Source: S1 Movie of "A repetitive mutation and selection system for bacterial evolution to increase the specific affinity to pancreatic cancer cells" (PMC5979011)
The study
The author mutates bacteria with UV light, then repeatedly discards those that bind normal human pancreatic duct cells (HPDE, an immortalized line) and keeps those that bind a pancreatic cancer line (Mia PaCa-2). The resulting bacteria are tested for how they interact with each cell type.

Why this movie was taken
Bacillus subtilis is motile, so live movies were used to watch bacteria meeting cells, before any washing or fixation. Here BSUV9c, a cloned B. subtilis strain from 9 cycles of mutation and selection, has been added to HPDE cells. Companion movies show the other combinations of bacteria (BSUV9c or wild type) and cells. Single panel, grey-scale differential interference contrast (DIC), with no fluorescence channel; the large cells are HPDE and the small rods are bacteria. Recorded for 4 min and played at 12x speed; 120 frames, so about 2 s per frame if evenly spaced. No clock or scale bar is visible; the objective (40x or 100x) is not stated for this movie.

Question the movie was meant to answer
How do the bacteria move around and interact with these cells, and do any contacts form, where, and for how long?

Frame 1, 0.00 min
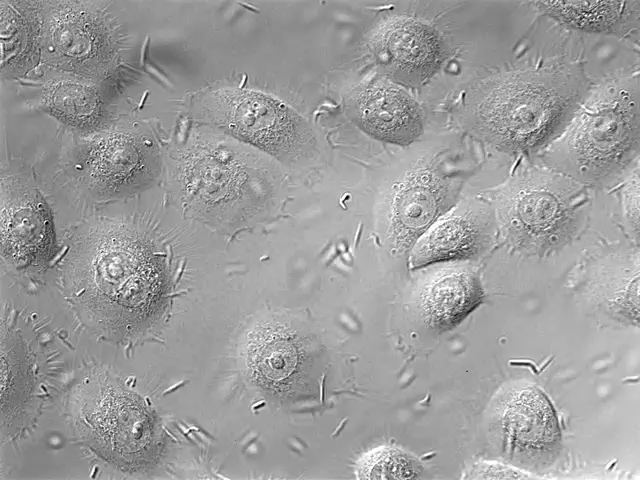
Two living partners share this dish: HPDE cells, an immortalized normal pancreatic duct epithelium, and BSUV9c, a mutated *B. subtilis* strain. The HPDE cells are spread on the substrate, singly and in small groups with bare gaps between them. Each has a thin peripheral lamella, a granular, organelle-rich centre and a nucleus with prominent nucleoli. Many margins carry fine projections, probably filopodia or retraction fibres, which could be the first structures a bacterium meets. The cells look well spread, without obvious blebbing.

*B. subtilis* typically swims with flagella spread over its body, alternating runs and tumbles, so it meets cells often. Staying there requires its wall and surface molecules to hold against swimming thrust and thermal motion. BSUV9c was selected by discarding bacteria that bound HPDE, so the test is whether encounters here are brief or lasting.

Rods already lie in the gaps, along several cell margins and apparently over some cell bodies. Blurred ones are above or below the focal plane, so the bacteria occupy the fluid in depth. Some are joined end to end, as in the bent pair or short chain beside one cell, probably siblings that have not separated. A single frame cannot tell an attached rod from one passing by or lying on the substrate; persistence over the coming frames will.

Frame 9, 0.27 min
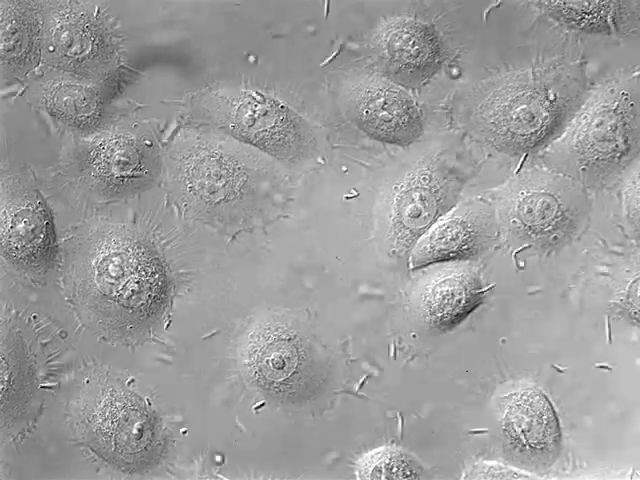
BSUV9c is behaving mainly as a swimming population that meets HPDE cells and moves on. Between successive frames most rods are replaced at new positions and orientations, too fast for thermal drift, and their varied headings argue against bulk flow. Flagellar swimming with frequent turns probably drives this. The bent chain beside the lower right cell has gone within about 6 s, so it was passing by, and most rods over or beside cells are equally transient.

A few stay. One rod beside the edge of the central lower cell, another between two right-hand neighbours and a short one at the lower left cell's margin all keep nearly the same pose. Over the upper right cell, a rod arrives by 0.03 min, becomes a compact, round body by 0.13 min and remains near there, as if caught by one pole and turned end-on. In the open gap, a small bent pair keeps its place but changes angle at every time point, as if pivoting on a point of attachment. Because that pair is away from any cell body, it probably holds to the substrate, so persistence alone does not prove binding to HPDE.

The HPDE cells keep their shape, with no visible response to these contacts.

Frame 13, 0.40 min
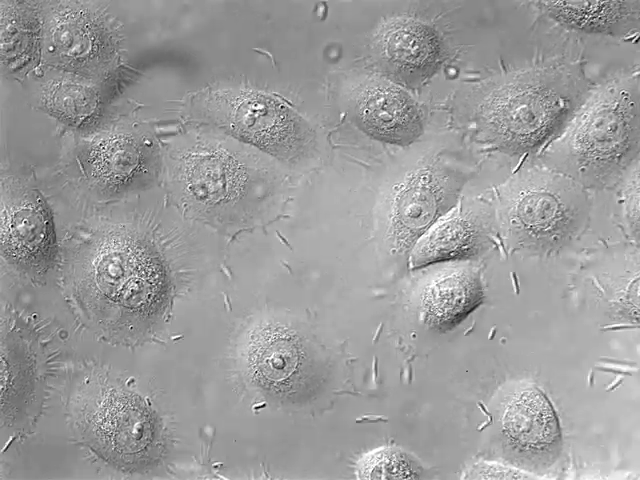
BSUV9c keeps swimming among the HPDE cells, and nearly all its contacts are brief. The rod projecting from the edge of a rounded cell is gone within about 2 s, as is the curled chain beside a neighbouring cell. Such quick departures suggest that flagellar thrust overcomes whatever adhesion forms on touching. A hinged pair now lies against the lower right cell, but it has only just arrived.

The two persistent rods, one beside the central lower cell and one between neighbouring cells, hold their poses throughout, now for at least 8 s here. Near the gap between two other cells, rods appear around the same spot for about 4 s with changing orientation. This could be a tethered pair pivoting or successive visitors.

The bent pair in the open gap has left within about 2 s of the last note, so any hold on the substrate was temporary. HPDE cells show no visible response.

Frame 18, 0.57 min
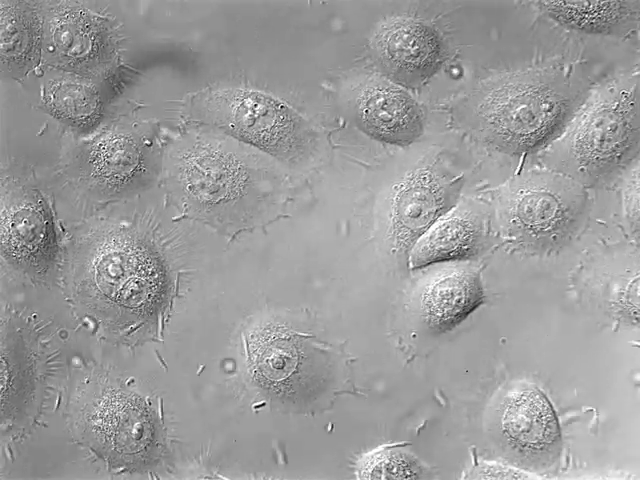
BSUV9c still makes mostly brief contacts with HPDE, but a third lasting one now looks likely. In the gap between two neighbouring cells on the right, a small bent pair or rod occupies the same spot at every time point for about 10 s while its angle keeps changing. This favours tethering at one point over successive visitors, although 2 s sampling cannot exclude replacement. Flagella or thermal motion could swing such a body around a hold on a cell projection or the substrate.

The two earlier persistent rods remain, the one between neighbouring cells tilting slightly, as expected if its hold is local rather than along its length.

Elsewhere, the hinged pair against the lower right cell leaves within about 2 s, and a rod later lying over that cell is gone just as fast. Rods newly lie over the central lower cell and along the binucleate cell's margin, too recently to call bound. The HPDE cells keep their shape.

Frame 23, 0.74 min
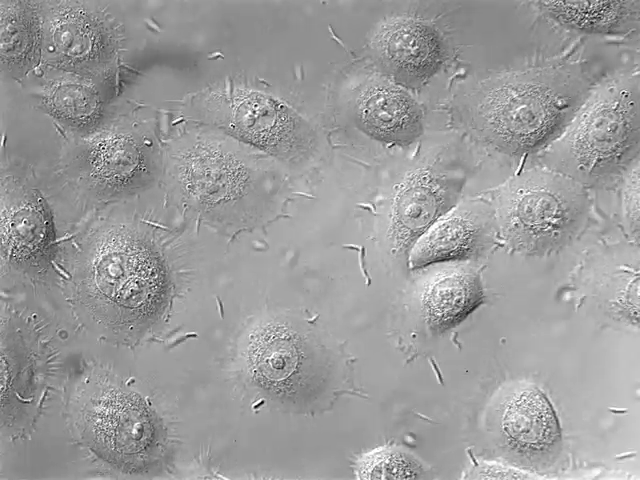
BSUV9c continues to touch HPDE cells often and hold on rarely. The rods noted over the central lower cell are gone within about 2 s, and those along the binucleate cell's margin are not held: later rods there differ in position and angle. A rod crossing the lower right cell's edge is likewise absent about 2 s later. Rods now between the binucleate cell and its left neighbour are new arrivals.

Both long-lasting rods persist through another 10 s. A further rod, projecting from the margin of the cell at the bottom right, keeps nearly the same position and angle throughout, suggesting attachment by one end to the cell or the adjacent substrate. In the gap between the two right-hand neighbours, a body still occupies the same spot with changing shape, but it briefly looks like a longer bent chain, so a visitor joining or replacing it remains possible.

HPDE margins and projections show no visible response, so the few holds probably reflect local adhesion rather than active capture.

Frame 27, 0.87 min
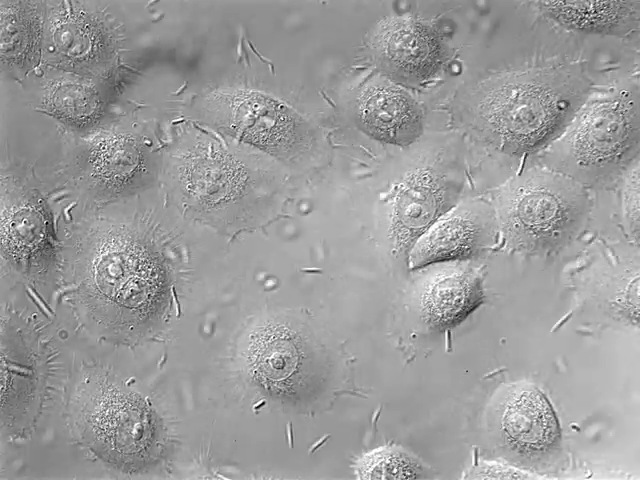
BSUV9c keeps sampling HPDE surfaces and mostly fails to hold. Rods lying over the paired upper cells, and others touching the lower one's scalloped margin, are each gone or replaced within about 2 s. Even the fine edge projections, likely first contacts, did not retain them here.

The few lasting holds continue: the rods beside the central lower cell and between neighbouring cells remain, as does a body in the gap between the right-hand neighbours. The rod at the bottom right cell's margin has swung to a more upright angle without leaving, which strengthens the case for attachment near one end.

A short rod at the outer edge of the paired upper cells also stays throughout, tilting only slightly. Whether it holds the thin lamella or the substrate beside it is unclear. Rods at the binucleate cell's margin and beneath the rounded cell in the lower right group last across the final two time points, too briefly to call bound.

HPDE cells show no visible response.

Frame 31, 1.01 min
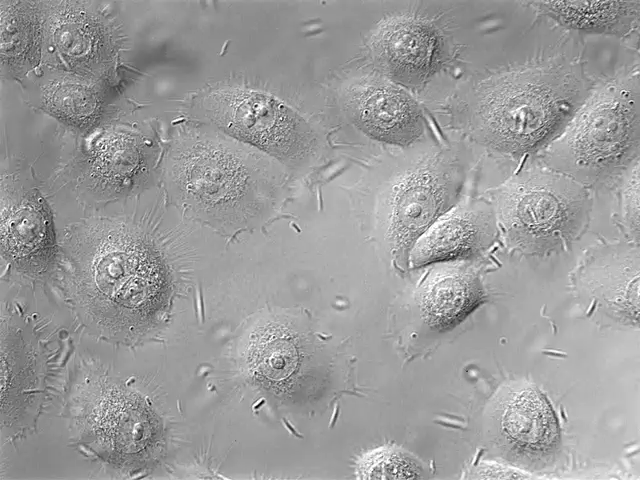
BSUV9c remains mobile around HPDE, and short contacts keep ending in departure. The rod beneath the rounded cell in the lower right group holds for about 2 s more, then is gone from that spot. The binucleate cell's marginal rod has also left, so neither was stably bound.

A bent pair beside a left-hand cell may be working its way to the neighbouring granular cell over about 8 s. Similar bodies appear at successive positions, ending defocused over that cell's upper margin. If they are one pair, its joined, bent form probably makes swimming inefficient, giving a slow contact without arrest.

The established holds survive, including those beside the central lower cell and between neighbours. The rod outside the paired upper cells stays put while another rod touches it and leaves within about 2 s, and the bottom right cell's rod tilts again, fitting local tethering. The gap between the right-hand neighbours now holds several rods, so crowding obscures the original occupant.

HPDE cells show no visible response; their projections look sharper at the end only because the recorded image quality steps there, so this is neither new protrusion nor a change in the cells.

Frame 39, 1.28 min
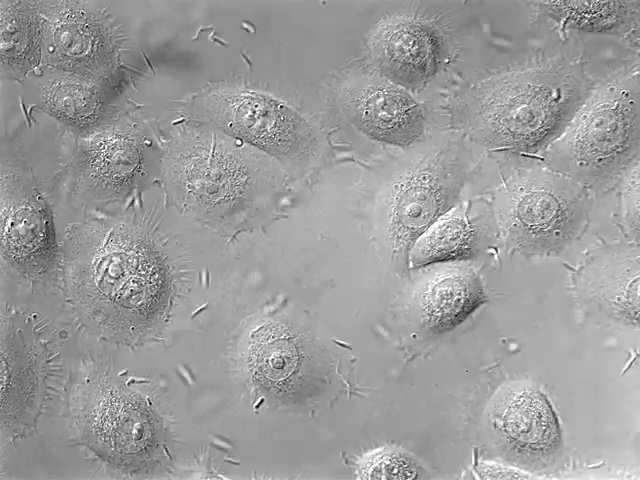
BSUV9c's few lasting contacts now look like tethers at a single point, and at least one proves reversible. The rod between neighbouring cells swings from a steep to a nearly flat pose, its upper end staying almost in place, so it probably holds by that end while flagella or fluid motion turn the rest. Whether the anchor is membrane, a projection or substrate remains unclear.

In the gap between the right-hand neighbours, bodies shift away, leaving the spot empty by 1.14 min. Bent rods or a chain appear there later, so this site was not continuously occupied, and my earlier tethered body could have been partly successive visitors.

The rods by the central lower cell, outside the paired upper cells and at the bottom right cell's margin persist. A compact body over the upper right cell recurs near one position, possibly a rod held end-on. Rods repeatedly touch the lower right cell's shaded edge but are gone by 1.28 min. HPDE cells show no visible response.

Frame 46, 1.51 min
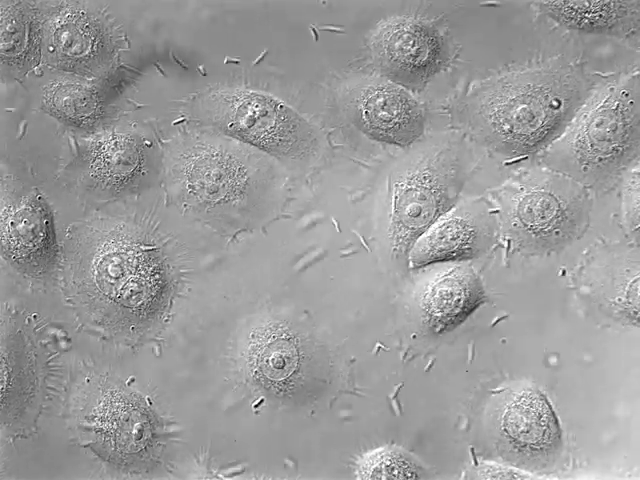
BSUV9c still meets HPDE mostly in passing, and one rod now shows how a held bacterium can keep moving. The rod between neighbouring cells on the right lies flat, stands steep at 1.41 min, then is flat again by 1.45 min, ending with the opposite tilt. The body swings around a roughly fixed region, which supports a local hold that works like a swivel, probably driven by flagella, although replacement between samples is possible.

The rods by the central lower cell and outside the paired upper cells barely move. A short body at the lower left cell's upper margin also keeps its place throughout, another candidate hold. The compact body over the upper right cell remains but now looks round, so an end-on rod or a cell vesicle are both possible.

Over the binucleate cell, successive rods are each gone by the next sampled time. The defocused cluster near the left-edge cell's projections and the rods across the lower left cell are too recent to call bound. HPDE cells show no visible response.

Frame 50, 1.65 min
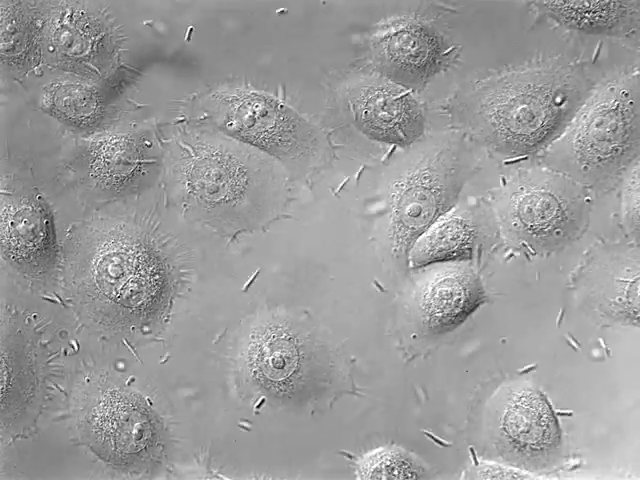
BSUV9c mostly keeps sampling HPDE without sticking, but one new contact may be holding. A rod reaches the lower edge of the upper central pair's lower cell by 1.55 min, and a rod stays there through 1.65 min, tilting from near upright to oblique. That fits about 6 s of tethering near one end, although replacement between samples is possible.

At the tapered, projection-bearing corner of the lower cell in the right-hand stack, a rod appears at two successive times in different poses, then is gone by 1.61 min. Projections may slow bacteria briefly, but this one did not trap its visitor. The rods over the lower left cell, and those later touching the lower right cell, also leave; the rod now projecting from the latter's shaded edge has just arrived.

The rod between the right-hand cells, a swivel earlier, now holds its pose, so its movement is intermittent. The rods by the central lower cell and at the bottom right margin persist too. HPDE cells show no visible response.

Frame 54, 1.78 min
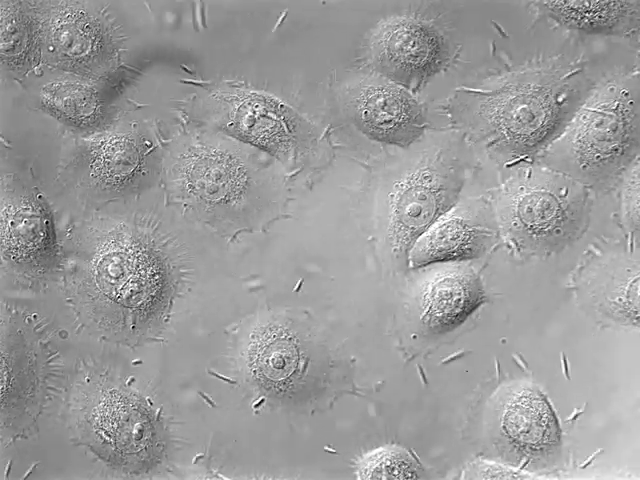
BSUV9c keeps visiting HPDE without accumulating there, and two holds that had lasted about a minute now end, so even long contacts are reversible. The rod at the outer edge of the left central pair is gone by 1.68 min, and the one projecting from the bottom right cell's margin leaves by 1.78 min, after tilting more steeply at its site.

Even around the firmly held rod between the right-hand cells, company is brief: rods lie beside its end, nearly in line with it, then across it, yet the arrangement changes at every time point, about 2 s apart. The held rod only tilts slightly, so it is not seeding an aggregate here.

The possible tether at the upper central pair's lower cell is over: no rod remains there by 1.71 min, making it a short hold at most. Rods at the lower right cell's shaded edge also turn over. Along the lower left margin of the cell below the held rod, a small bent body recurs while changing shape, fitting a loose tether or successive visitors.

The rod by the central lower cell and two short bodies at the lower left cell's margin persist. The compact body over the upper right cell loses its round appearance at 1.68 min, then regains it, which favours a tilting end-on rod over a vesicle. HPDE cells show no visible response.

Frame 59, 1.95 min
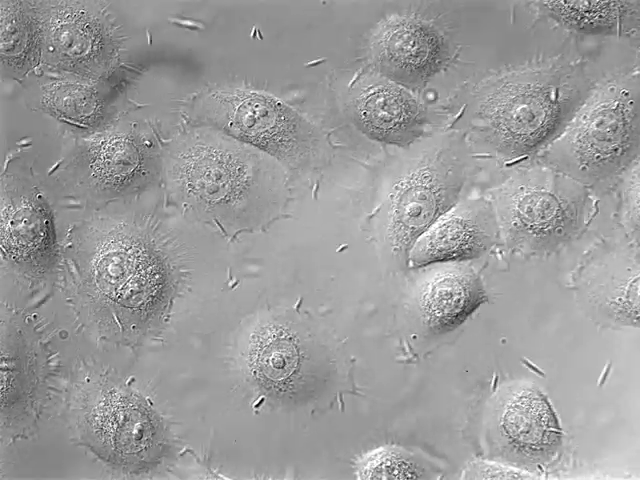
BSUV9c still touches HPDE mostly in passing, but the compact body over the upper right cell now looks like a bacterium. It alternates between a round and a fainter form, then becomes a short upright rod at 1.92 and 1.95 min, in nearly the same place. A rod held near one pole and rocking between end-on and side-on would do this; a vesicle would not elongate, so I now favour a tethered rod, although a visitor beside a vesicle is still possible.

The rod between the right-hand cells tilts only slightly, while the rod crossing it and another in line with it each leave within about 2 s. The small bent body at the lower left margin of the cell below again recurs at every time point in changing shapes, favouring a loose tether. The rod by the central lower cell and the two short bodies at the lower left cell persist.

At the lower right cell's shaded edge, a rod keeps its pose for about 2 s, then is replaced or shifts. HPDE cells show no visible response.

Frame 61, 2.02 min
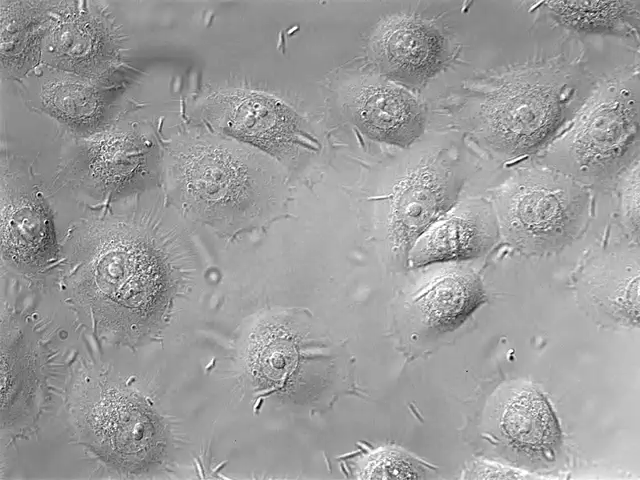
BSUV9c still reaches HPDE surfaces far more often than it stays. Rods lying over the left central pair at 1.98 min are gone by 2.02 min, and the bent chain at the margin of the right-hand cell below the held rod has left by 1.98 min. By 2.02 min fresh rods overlie the right-hand stack and the central lower cell, and several gather at the rounded bottom cell, where none were visible 2 s before. This is probably chance convergence of swimmers; whether any hold there is still open.

The body over the upper right cell turns round, then oblique, with a small shift. This again fits a rod rocking on a short hold. The small bent body at the right-hand cell's lower left margin also changes pose without leaving.

The rod between the right-hand cells barely moves. The one by the central lower cell also stays as another rod or pair comes to lie against it. HPDE cells show no visible response.

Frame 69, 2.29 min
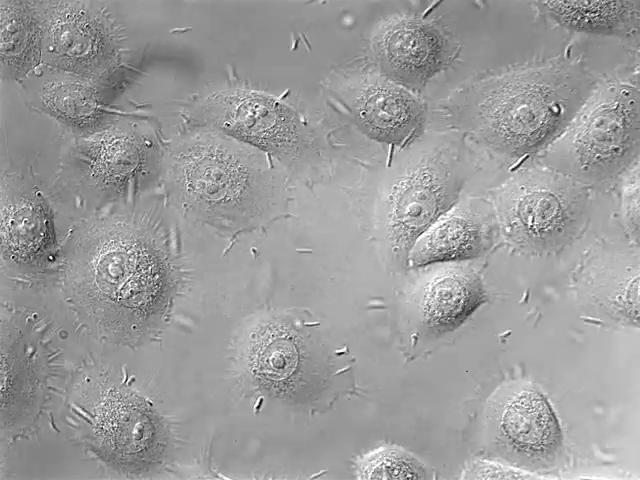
BSUV9c still fails to accumulate on HPDE, and the gathering at the rounded bottom cell was only a crossing of swimmers: it has dispersed by 2.05 min, and a later rod over that cell also leaves. The star-like group above the binucleate cell vanishes as fast.

A new hold seems to form at the left-edge cell. A short rod at its shaded margin by 2.05 min becomes a compact, round body from 2.15 min and remains there, about 14 s in all. It may have been caught by one pole and turned end-on, though replacement between samples is possible.

The visitor against the central lower cell's rod leaves by 2.15 min without dislodging it. The rod between the right-hand cells tilts more steeply but stays. The upper right cell's body has shifted toward the nucleus by about a rod length since 2.02 min, suggesting a loose or sliding hold, while the bent body at the right-hand cell's lower left margin is no longer visible. Rods now touching both central pairs are new arrivals. HPDE cells show no visible response.

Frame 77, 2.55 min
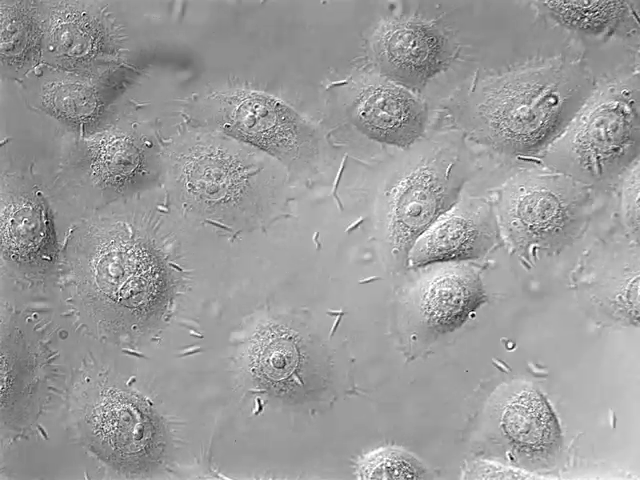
BSUV9c keeps swimming past HPDE, while the few held rods reveal how loosely they are anchored. The rod between the right-hand cells swings through a wide arc: oblique at first, it crosses to the opposite tilt at 2.39 min, lies nearly flat by 2.45 min and tilts slightly the other way by 2.55 min, without leaving its site. This supports the earlier swivel reading, a hold at a small point with the body turned by flagella or fluid motion.

The rod by the central lower cell turns too, from oblique to upright by 2.36 min, and then stays upright. It moves about its own site in a small step rather than swinging freely, so it is probably held more closely along its length.

The compact body at the left-edge cell now lies as a short, oblique rod in the same place, favouring a bacterium held by one pole over a vesicle. Another candidate appears at the shaded edge of the lowest cell in the right-hand stack. Rods arrive there by 2.39 min, and a compact body sits there at 2.52 and 2.55 min, too briefly to call bound. A short rod also settles at the bottom right margin by 2.46 min and stays.

The rod projecting below the upper central pair is gone by 2.39 min. HPDE cells show no visible response.

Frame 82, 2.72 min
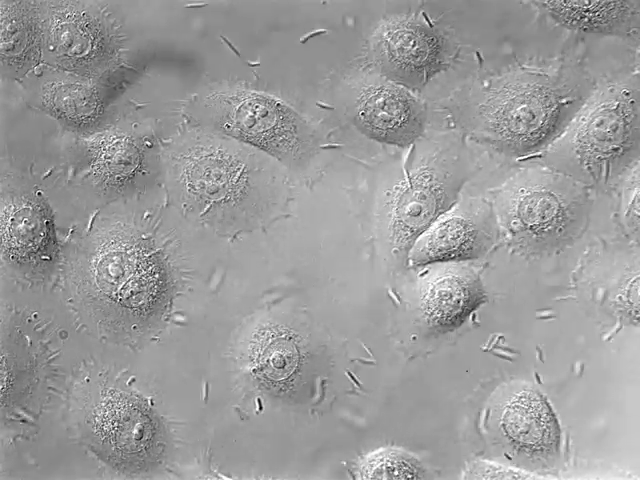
BSUV9c still turns over quickly around HPDE, but the candidate at the shaded edge of the lowest cell in the right-hand stack now looks like a real hold. It stays to 2.72 min, at least 12 s, going from a round profile to a short, curved rod. A bacterium anchored near one pole and tipping from end-on to side-on would do this, although replacement between samples is possible. At the top of the upper central pair, a rod lies across the upper cell's margin in one fixed pose from 2.59 to 2.72 min, about 8 s, another short hold among fine projections.

The rod between the right-hand cells swings only slightly, to the opposite tilt. The rods by the central lower cell and at the left-edge cell persist, as do the two short bodies at the lower left cell. The upper right cell's body loses its round form at 2.66 min, looks round again at 2.69 min and is a short oblique rod at 2.72 min, so it is rocking near its site rather than leaving.

Rods below the right-hand cell are gone within about 2 s. A short rod newly lies at the cleft in the stack by 2.69 min; it and the cluster in the nearby gap are too recent to judge. HPDE cells show no visible response.

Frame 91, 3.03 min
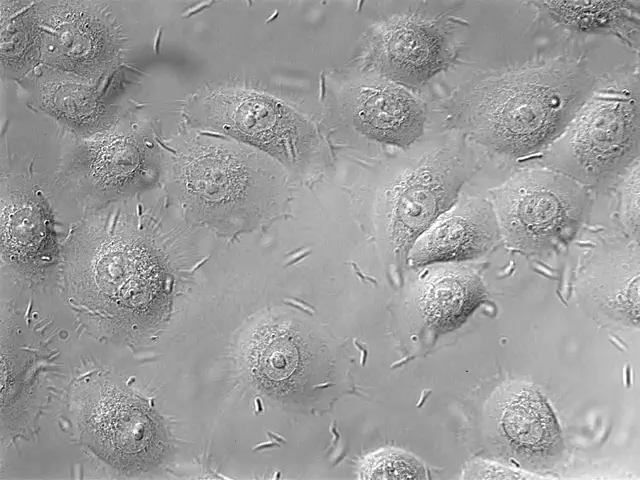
BSUV9c contacts with HPDE still turn over, but a new hold is confirmed in the cleft of the right-hand stack. The short rod there keeps its site and nearly its pose to 3.03 min, about 20 s. The cell edges may limit its swinging, though whether it holds membrane or substrate is unclear.

The hold I called real at the lowest cell's shaded edge was temporary: its curved body is gone by 2.82 min, about 20 s after rods first settled there. Different rods then cross that edge, and the rounded body there at 3.03 min may be another visitor. The gap cluster disperses within about 2 s.

The upper right cell's body still holds: it lies side-on as a short rod at 2.79 and 2.82 min and is round again near the nucleus by 2.89 min. Turning between side-on and end-on in one place fits a bacterium tethered near one pole much better than a vesicle.

The rods between the right-hand cells, by the central lower cell and at the left-edge cell persist, and so does the one at the bottom right margin. HPDE cells show no visible response.

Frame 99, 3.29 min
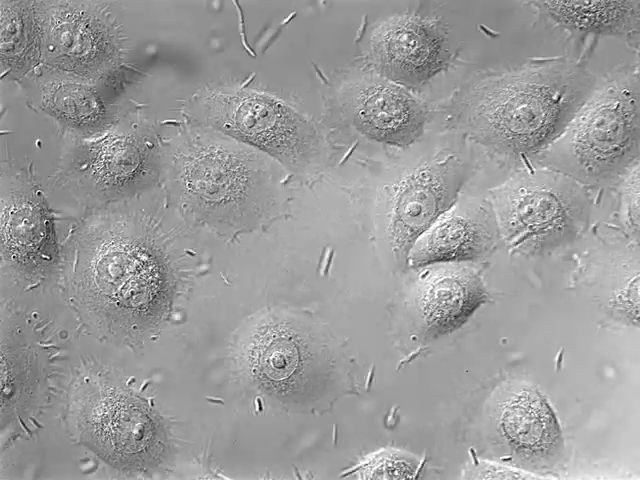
BSUV9c still meets HPDE mostly in passing. What looks like one upright rod, or pair, crosses the upper central pair in similar steps: over the upper cell at 3.13 min, between the cells, then over the lower one at 3.19 min, and gone by 3.26 min. Such a steady glide suggests swimming just above the membrane without arrest. The rounded body at the lowest stack cell's shaded edge leaves within about 2 s, confirming a visitor.

The rod between the right-hand cells steepens by 3.16 min and tilts the opposite way by 3.29 min, with one end nearly fixed, again fitting a swivel-like hold near one pole. The cleft rod instead keeps its pose, now for about 36 s, so its hold is more rigid or confined. The rods by the central lower and left-edge cells persist.

At the bottom right margin, a rod appears by 3.23 min and stays to 3.29 min, projecting from the same place as the rod that left there earlier. Reuse of one spot suggests a locally favourable surface, though coincidence is possible. The short rod held beside it since 2.46 min remains. Rods now at the rounded bottom cell are new arrivals. HPDE cells show no visible response.

